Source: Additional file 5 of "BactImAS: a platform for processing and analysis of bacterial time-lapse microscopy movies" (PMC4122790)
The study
The authors present semi-automated software for outlining and tracking single bacteria in time-lapse movies, and test it on Mycobacterium smegmatis carrying a fluorescent reporter for the icl gene.

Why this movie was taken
It is the red fluorescence channel of a recording also filmed in phase contrast and green fluorescence (GFP, the icl reporter; not shown here). Red is DsRed2, expressed from a constitutive construct at an independent chromosomal locus and used as a reference for general differences in gene expression between cells. It is shown as a single greyscale panel, with brighter meaning more red signal. Live cells grow in a microfluidic device in flowing medium containing glucose, which is replaced by acetate after about 29 h; the label "Acetate" appears in late frames. Images were taken every 10 min, and the printed clock runs from 00:00 to 36:30 h. The original pixel size was 0.129 µm; whether the movie file keeps that scale is not stated, and there is no scale bar.

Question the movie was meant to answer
What do the individual cells and their red signal do over time, before and after the change of carbon source?

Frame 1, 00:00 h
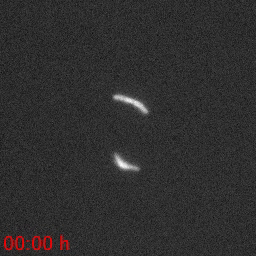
Two founder cells of *Mycobacterium smegmatis* sit apart in the flow chamber, with glucose medium supplying carbon and energy. In other work, mycobacteria elongate by inserting new wall at their poles, usually faster at the old pole, and then divide by a septum that often lies off-centre, so sisters can differ in size and growth. Each cell also makes DsRed2 constitutively. Because this protein is stable and slow to mature, its brightness reflects the balance between synthesis and dilution by growth, not instantaneous promoter activity.

The experiment will later replace glucose with acetate. Acetate enters metabolism as acetyl-CoA, and cells need isocitrate lyase, the icl product, to run the glyoxylate shunt and build biomass without losing that carbon as CO2. The GFP reporter follows icl; DsRed2 shows whether expression changes more generally.

Both cells already hold clear DsRed2 signal, so both have been expressing it before filming. It fills the upper, gently curved rod almost evenly, as expected for a soluble cytoplasmic protein. The lower cell is sharply bent and brightest at the bend, probably because it is thicker or tilted there, though two sisters hinged at a recent division site are possible. Growth cannot be judged from one frame.

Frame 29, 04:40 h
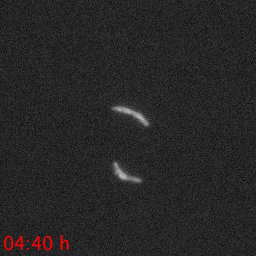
Both founders are still alive to the extent that they are slowly lengthening, but they are growing far below their capacity. The upper gains about 8% and the lower about 12% in 4 h 40 min, nearly all of it after the first two hours, and neither visibly divides. *M. smegmatis* in rich medium typically doubles in about 3 h, so these cells are probably in lag, rebuilding ribosomes and wall-synthesis machinery after loading or adjusting to the chamber.

DsRed2 falls gradually in both cells, by roughly a quarter to a third, more than this little growth could dilute it. Because the protein is stable, breakdown is an unlikely main cause; repeated exposure probably bleaches it faster than slow cells replace it, although reduced illumination, suggested by a slightly darker background, could contribute.

The lower cell keeps its bend, still brightest there, with no dark gap to mark a septum, so one bent cell and two attached sisters both remain possible. The two cells shift together, which is stage drift, as mycobacteria lack flagella.

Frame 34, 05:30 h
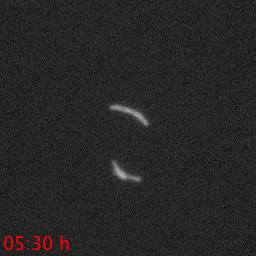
Both founders keep creeping forward in growth, with no division visible. Once stage drift is removed, the two ends of the upper rod move outward by similar small amounts, together a few percent of its length in 50 min, which suggests that both poles insert wall. In other work mycobacteria elongate preferentially from the old pole (PMC5871693), but no such bias shows here, and one frame pair could not say which pole is older. The pace is faster than the average so far, perhaps an early sign of the lag easing, but still well below this species' usual rate.

The lower cell lengthens by a similar fraction within error. Its thick, bright arm still narrows abruptly into the thinner one, which keeps two attached sisters possible, but its outline varies with focus and no gap opens, so no division can be called.

DsRed2 continues its slow dimming in both cells. The change is small enough for focus to contribute, so it gives no evidence of changed expression.

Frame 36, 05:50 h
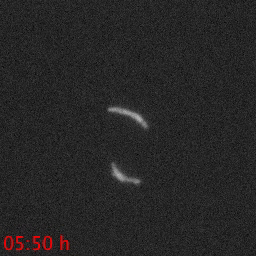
Both founders probably keep extending, but 20 min is too short to compare them. Set against the frames on either side, both ends of the upper founder move outward by about the same amount once stage drift is removed, so there is no sign of growth at only one pole. The lower founder also lengthens slowly over the surrounding hour, by a similar fraction. Both cells therefore seem to be leaving lag together, though still slowly. The lower cell's thick arm still narrows into the thinner one without a gap, so one bent cell and two attached sisters both remain possible.

At 05:40 both cells briefly spread into faint discs, which is lost focus rather than lysis, because both return with their shape and DsRed2 intact. DsRed2 is essentially unchanged, so both envelopes are still holding their cytoplasm and nothing points to altered expression.

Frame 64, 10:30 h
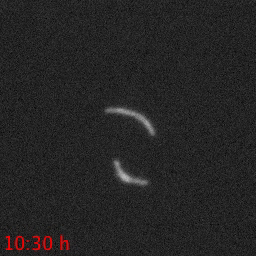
Both founders grow clearly at first, then begin to part. The upper cell lengthens by about 30% in 4 h 40 min, against roughly 8% over the first such stretch, and it is fastest at the end. The lower gains about 20%, nearly all before 09:20, and then slows. Both remain well short of this species' usual 3 h doubling, so they are probably still rebuilding biosynthetic capacity.

After allowing for drift, both ends of each cell move outward, so both poles probably insert wall. No separation is visible in DsRed2: a faint mid-cell dip in the upper cell does not persist, and a septum could form without showing in this cytoplasmic signal. In the phase-contrast movie of the same field the authors outline the upper founder as two cells by 09:50. The lower cell's outer bend repeatedly shows a slight shoulder, modestly favouring two hinged sisters over one bent cell.

DsRed2 stops falling. In the upper cell it holds despite the added volume, so synthesis now offsets dilution and bleaching. In the lower cell it reaches its minimum near 08:00 and then climbs by about a quarter as lengthening slows, as expected if a stable protein is still made but less diluted.

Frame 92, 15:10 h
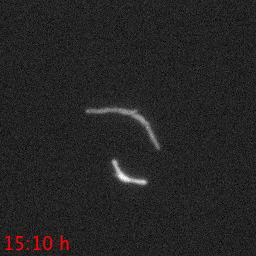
The two founders now part ways: the upper one grows and probably divides, while the lower one stalls but keeps making protein. The upper lineage lengthens by about 60% in 4 h 40 min, a doubling time near 7 h. Both outer ends advance by similar amounts while the curved middle stays put, which supports wall insertion at both old poles. From about 14:10 a notch appears near its middle, and by 15:10 a small spur juts out there, as if one daughter's new pole were slipping past its sister's. Mycobacterial sisters are known to separate by fast mechanical snapping (PMC5871693), so this is probably the first visible separation, with the septum completed earlier and unseen. A sharper bend in the distal half may mark a further site, and the authors' phase-contrast outlines of this field already divide the lineage into four cells by 15:10.

The lower founder gains almost no length. Its DsRed2 nevertheless rises by more than half while the upper's holds or dims slightly, too different for focus alone. Synthesis without dilution by growth would let this stable protein accumulate; greater expression is also possible.

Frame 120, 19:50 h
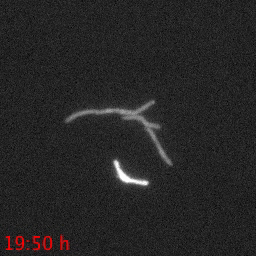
The upper founder's lineage has now separated at two visible sites and is accelerating, while the lower founder stays growth-arrested but keeps building up protein. The first break is confirmed: each sister has a free end that slides past the other. A second notch in the distal half, visible from about 15:30, becomes a spur by about 16:40. That makes at least three cells: a long one, a short middle one and another outer one. Septa that have not yet parted do not show in DsRed2, and the authors' phase-contrast outlines count five cells by 19:50. Separations this close together suggest that the long founder already held several septa. True branching is less likely, though the second site is less clear.

Combined length grows by roughly 90%, a doubling time near 5 h against 7 h before. New poles, not just old ones, now extend substantially, so my old-pole emphasis was too narrow. Confined growth probably forces the ends past one another.

DsRed2 holds nearly level in the growing cells but climbs in the lower one until its thick middle reaches display saturation, supporting continued synthesis without dilution, though increased expression remains possible. The rise slows toward 19:50. That cell is still making protein while it accumulates signal.

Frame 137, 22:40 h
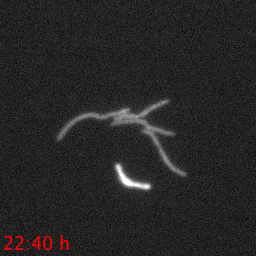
The upper lineage shows a third visible separation, while the lower founder stays arrested. A step appears about midway along its long cell near 20:20 and becomes a free end by 20:50, which then slides past its sister. This looks like another division, slightly unequal because the outer daughter is longer. Four cells is therefore a minimum: septa that have not parted stay hidden in DsRed2, and the authors' phase-contrast outlines count eight by 22:40. The second division is now more secure: the outer cell's new pole emerges on the opposite side of its neighbour, fitting two separate cells better than a branch.

Combined length rises by about 50% in 2 h 50 min, a doubling time still near 5 h, so the acceleration has levelled off for now. Inner and outer ends both advance, so new and old poles probably all insert wall. Growing sisters bypass one another and bend, probably from mutual pushing and adhesion.

The lower cell gains no measurable length. Its DsRed2 has reached a plateau, even in the thin arms where the display is not saturated, so synthesis and loss are probably now in balance; it looks slightly dimmer at 22:40 only because that frame is softer. DsRed2 in the growing cells holds, so synthesis nearly matches dilution.

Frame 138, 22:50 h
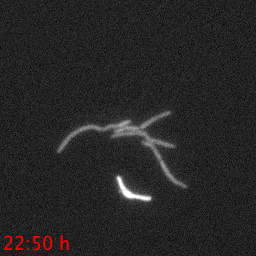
The upper lineage is probably still growing, but ten minutes is too short to show it. A 5 h doubling time would add only 2–3% in length, and after shared stage drift is removed the free ends move outward by no more than blur allows. No new notch or free end appears, so no further division can be called.

Sharper focus now resolves the crowded middle into strands lying side by side, with at least two inner ends pointing back along the long cell. This fits separate sisters bypassing one another, and strengthens the case for separate cells over true branching. At least four have visibly parted; the authors' phase-contrast outlines count nine in this frame, because joined sisters look continuous in DsRed2.

The arrested lower cell gains no length, and its DsRed2 looks as bright as before 22:40, so the softer look ten minutes earlier was focus. It still holds its DsRed2, but saturation in its thick middle hides small changes there.

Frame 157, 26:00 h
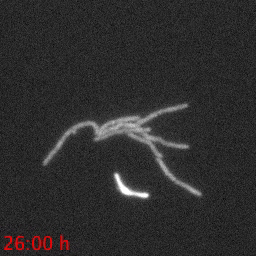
The upper lineage keeps growing steadily on glucose and continues dividing, while the lower founder stays arrested. Combined length rises by about 50% in 3 h 10 min, so the doubling time holds near 5 h, still short of the species' usual pace.

After drift is removed, all four outer ends advance and inner ends slide further past their neighbours, fitting growth at both old and new poles. The long cell's shallow dip deepens into a sharp kink from about 24:20, where sisters' inner ends crowd against it. Growth against adhering sisters probably buckles it, though an incomplete separation there is possible.

By 26:00 a small spur marks the long outer arm and a step the opposite one. Both resemble earlier separations, but they are too new to confirm. Another free end emerges from the crowded middle, but I cannot trace its cell. In the authors' phase-contrast outlines the lineage roughly doubles its cell number over this interval, from nine to seventeen, so most new septa are hidden here.

DsRed2 rises modestly in the growing cells, so synthesis slightly outpaces dilution; sharper focus could contribute. The arrested cell's DsRed2 stays on its plateau, but in phase contrast its upper arm becomes less dense, an early hint that it may be losing cell material.

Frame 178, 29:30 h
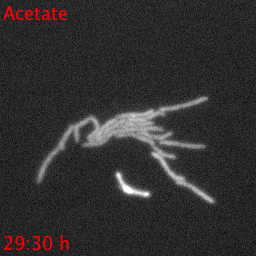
The upper lineage spends most of this interval completing divisions on glucose, with acetate marked only at the end. The two tentative separations are now convincing: the long outer arm's spur elongates into a free arm, and the opposite arm's step resolves into two ends sliding past each other on opposite sides, as two new poles should. Further probable separations follow, at a second site on that opposite arm by 28:20, on the upper arm by 28:30, and farther out on the long outer arm by 28:50. Outer ends keep advancing, and the central bundle thickens as inner sisters extend alongside one another. Crowding and joined sisters hide the full count here; the authors' phase-contrast outlines reach about thirty cells by 29:30.

Acetate is first marked at 28:50. The next 40 min bring little tip advance, but blur prevents calling growth arrest. Any metabolic adjustment, including icl induction, is invisible in this channel.

DsRed2 stays steady or rises slightly in the isolated growing arms, so synthesis at least matches dilution; extra brightness in the bundle may be overlap. The arrested founder gains no length, and its unsaturated arms dim by roughly 15%. It also loses contrast in phase, which began before the switch, so bleaching without full replacement, or leakage from a failing cell, is more likely than any effect of acetate.

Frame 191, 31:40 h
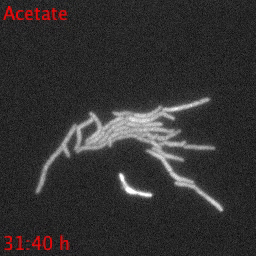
The upper lineage keeps growing and separating through its first 2 h 50 min marked as acetate, so the small advance I noted at 29:30 was not the start of a general arrest. The lineage as a whole gains about 25% since then, a doubling time of 6–7 h against about 5 h on glucose. Stored carbon may contribute, but acetate use through the glyoxylate shunt fits: the companion GFP channel of this field shows the icl reporter rising strongly in the growing cells from about 30:00. In other work, mycobacteria run negligible glyoxylate-shunt flux on glucose and substantial flux on acetate (PMC4999502).

New poles extend strongly: the step on the lower outer arm becomes two long ends lying side by side, and the spurs on the opposite and upper arms lengthen into free ends. These confirm separations set up mostly on glucose. More ends emerge along the bundle's upper and lower edges, and a fresh step on the middle arm may be another separation. The old kink now juts out, favouring hidden division there over simple buckling.

Growth is uneven: the upper arm's outer tip, which was advancing normally before the switch, stops near 29:20. That cell brightens in DsRed2 while its icl reporter stays low, so it probably fails to switch to acetate. DsRed2 holds in most growing cells, so synthesis still matches dilution. The founder stays arrested.

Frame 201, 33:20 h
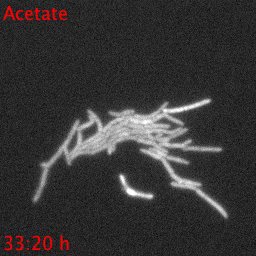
The growing lineage is still making cell mass more than 4 h after the acetate label appeared. Because flowing medium should have washed out the glucose, acetate is increasingly the likely carbon source, probably through the glyoxylate shunt. The clearest outer cells gain about 20% in 1 h 40 min, a doubling time of 6–7 h, perhaps slightly slower than before.

New poles advance with old ones: the paired ends on the lower arm slide further past each other, and the middle arm's step becomes a free end, confirming that separation. A spur at the bend of the long outer arm is probably a new one. More ends project from the bundle, whose strands crowd and splay as sisters push past one another.

The upper arm's outer cell gains almost no length yet brightens, while its neighbour's end extends beside it. As in the arrested founder, DsRed2 synthesis probably continues without dilution, now in a close relative of growing cells. The founder itself remains arrested, its arms at most slightly dimmer.

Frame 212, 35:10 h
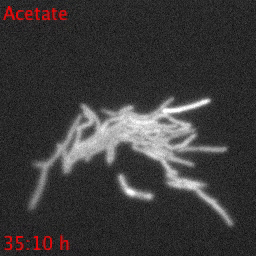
Six hours after the acetate label appeared, the growing lineage is still building wall and dividing, which makes leftover glucose an unlikely fuel and acetate use through the glyoxylate shunt more likely. The clearest outer cells gain about 15–20% in 1 h 50 min, a doubling time of roughly 7–9 h, so growth is sustained but probably slower than on glucose, allowing for blurred tips.

The spur at the bend of the long outer arm lengthens into a free end, confirming that separation. Fresh steps nearer the bundle on this arm and on the lower outer arm are probably new ones. Another end keeps pushing out of the bundle's lower edge, so inner poles still extend despite crowding.

The upper arm's outer cell gains no length but brightens further, consistent with continued DsRed2 synthesis without dilution. The founder also stays arrested, and its arms are clearly dimmer than at their peak even when focus is sharp. Bleaching may now outpace its synthesis. In the phase-contrast movie of this field it has also lost much of its density while keeping its outline, so slow loss of cell material, perhaps death, is at least as likely.

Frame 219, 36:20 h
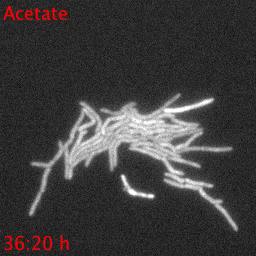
Seven and a half hours after the acetate label appeared, the lineage is still growing and separating, so acetate very probably sustains it. The clearest outer cells gain roughly 7–11% in 70 min, but sharper focus trims their tips. Taken over the last three hours, the lineage's total area doubles in about 7–8 h, so growth on acetate is slower than on glucose without a clear further decline.

The two tentative separations are now supported. On the lower outer arm, the cells near the bundle resolve into stacked strands with staggered free ends, and on the long outer arm the step becomes a projecting end. A new spur appears farther out on the lower arm by 35:20 and lengthens, probably a further division. Ends along the bundle's lower edge also advance, two of them now resolved as paired sisters, so inner poles keep inserting wall.

DsRed2 holds in growing cells. The bright upper cell remains nearly arrested while its neighbour extends, although its icl reporter has begun to rise in the companion GFP channel, which may be a late attempt to adapt. The founder does not lengthen. Its arms look bright when focus sharpens, but they remain some 25–30% below their peak, and it is pale in phase contrast, so it is probably still losing material.

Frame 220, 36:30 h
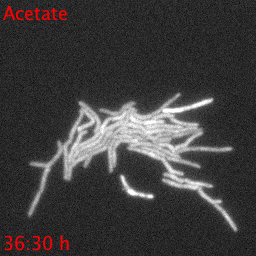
The lineage is probably still extending on acetate as the recording ends, though at a doubling time of about 7 h ten minutes should add only 1–2%. With shared stage drift removed, several free ends lie slightly farther out, most clearly the paired sisters below the bundle and the side arm on the long outer branch. Each shift is near the blur limit, but their shared outward direction fits continued polar wall insertion. No new separation can be called.

The founder gains no length and remains brighter than when filming began, though well below its peak. The nearly arrested upper cell is now the brightest in the field. DsRed2 in the growing cells is unchanged.

Over the whole movie, one founder became a crowded family while the other never visibly completed a division. Both arrested cells brightened when their growth stopped, so DsRed2 probably reports the balance of synthesis and growth dilution as much as expression. That matters when it serves as the reference for icl-GFP, because a ratio of the two would make an arrested cell look less induced than it is.

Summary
*M. smegmatis* elongates by adding wall at its poles, then septates and separates; in each cell, constitutive DsRed2 reflects synthesis minus growth dilution and bleaching. Two founders began similarly bright at 00:00. Both barely grew for two hours, then lengthened by the same fraction, about 40%, until roughly 09:20, while their DsRed2 dimmed, probably during lag.

They then diverged. The upper founder accelerated, showed its first notch near 14:10 and a second from about 15:30, then held a doubling time near 5 h. Its descendants extended at old and new poles, slid past one another and packed into a bundle. The lower founder slowed after about 09:20 and had stopped by about 13:00. Its DsRed2 rose from about 08:30, saturated the display at its bend, levelled off by 20:00 and fell by some 25–30% in its thin arms from about 26:00.

The acetate label appeared at 28:50. The lineage kept growing and separating to 36:30, probably on acetate through the glyoxylate shunt, with a doubling time of about 6.5–7 h. One outer cell on the upper arm stopped lengthening by 29:30 and about doubled its DsRed2.

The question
The movie answers this well for growth. One founder built a family while the other arrested, brightened, then slowly dimmed (00:00, 10:30, 22:50, 36:20), and growth and separation continued after the switch (31:40, 36:30).

DsRed2 in growing cells fell early, then rose modestly from about 23:00. Because the rise began before acetate, I cannot credit the switch; focus may contribute.

Slower growth on acetate is supported by the whole lineage's area, though crowding and a brightening bundle limit precision, and no glucose-only control exists. Visible separations undercount cells: the authors' phase-contrast outlines reach about sixty by 36:30. This channel cannot show icl induction, but the companion GFP movie of the same field shows it rising strongly in the growing lineage from about 30:00.

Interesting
1. The arrested founder gained signal without length, so protein synthesis probably outlived growth. From about 23:00 to 27:00 it began to lose density in the companion phase-contrast movie, and then DsRed2, all before acetate. A dying or leaking cell fits this better than a dormant one, but bleaching could explain the dimming. I am confident of the arrest and both changes, and moderately of the cause. A viability dye and DsRed2 recovery after bleaching would test it.

2. The upper arm's outer cell was advancing normally, then stopped within about 40 min of the switch while its relatives grew. Its icl-GFP stayed low for about six hours and rose only late, while a neighbouring arm's rose about fivefold. Failed or much delayed adaptation to acetate is therefore the best reading, with moderate confidence; low icl could also be a result of arrest. One cell cannot decide, so many lineages and a glucose-to-glucose control would help.

3. Separations clustered in time and ends slid past each other, and phase-contrast outlines mark cell boundaries hours before ends part, suggesting that long cells carried several completed septa. I am moderately confident; true branching is not excluded at every site. A membrane dye or labelled septal protein, with fluorescence bleaching to test cytoplasmic continuity, would distinguish these.

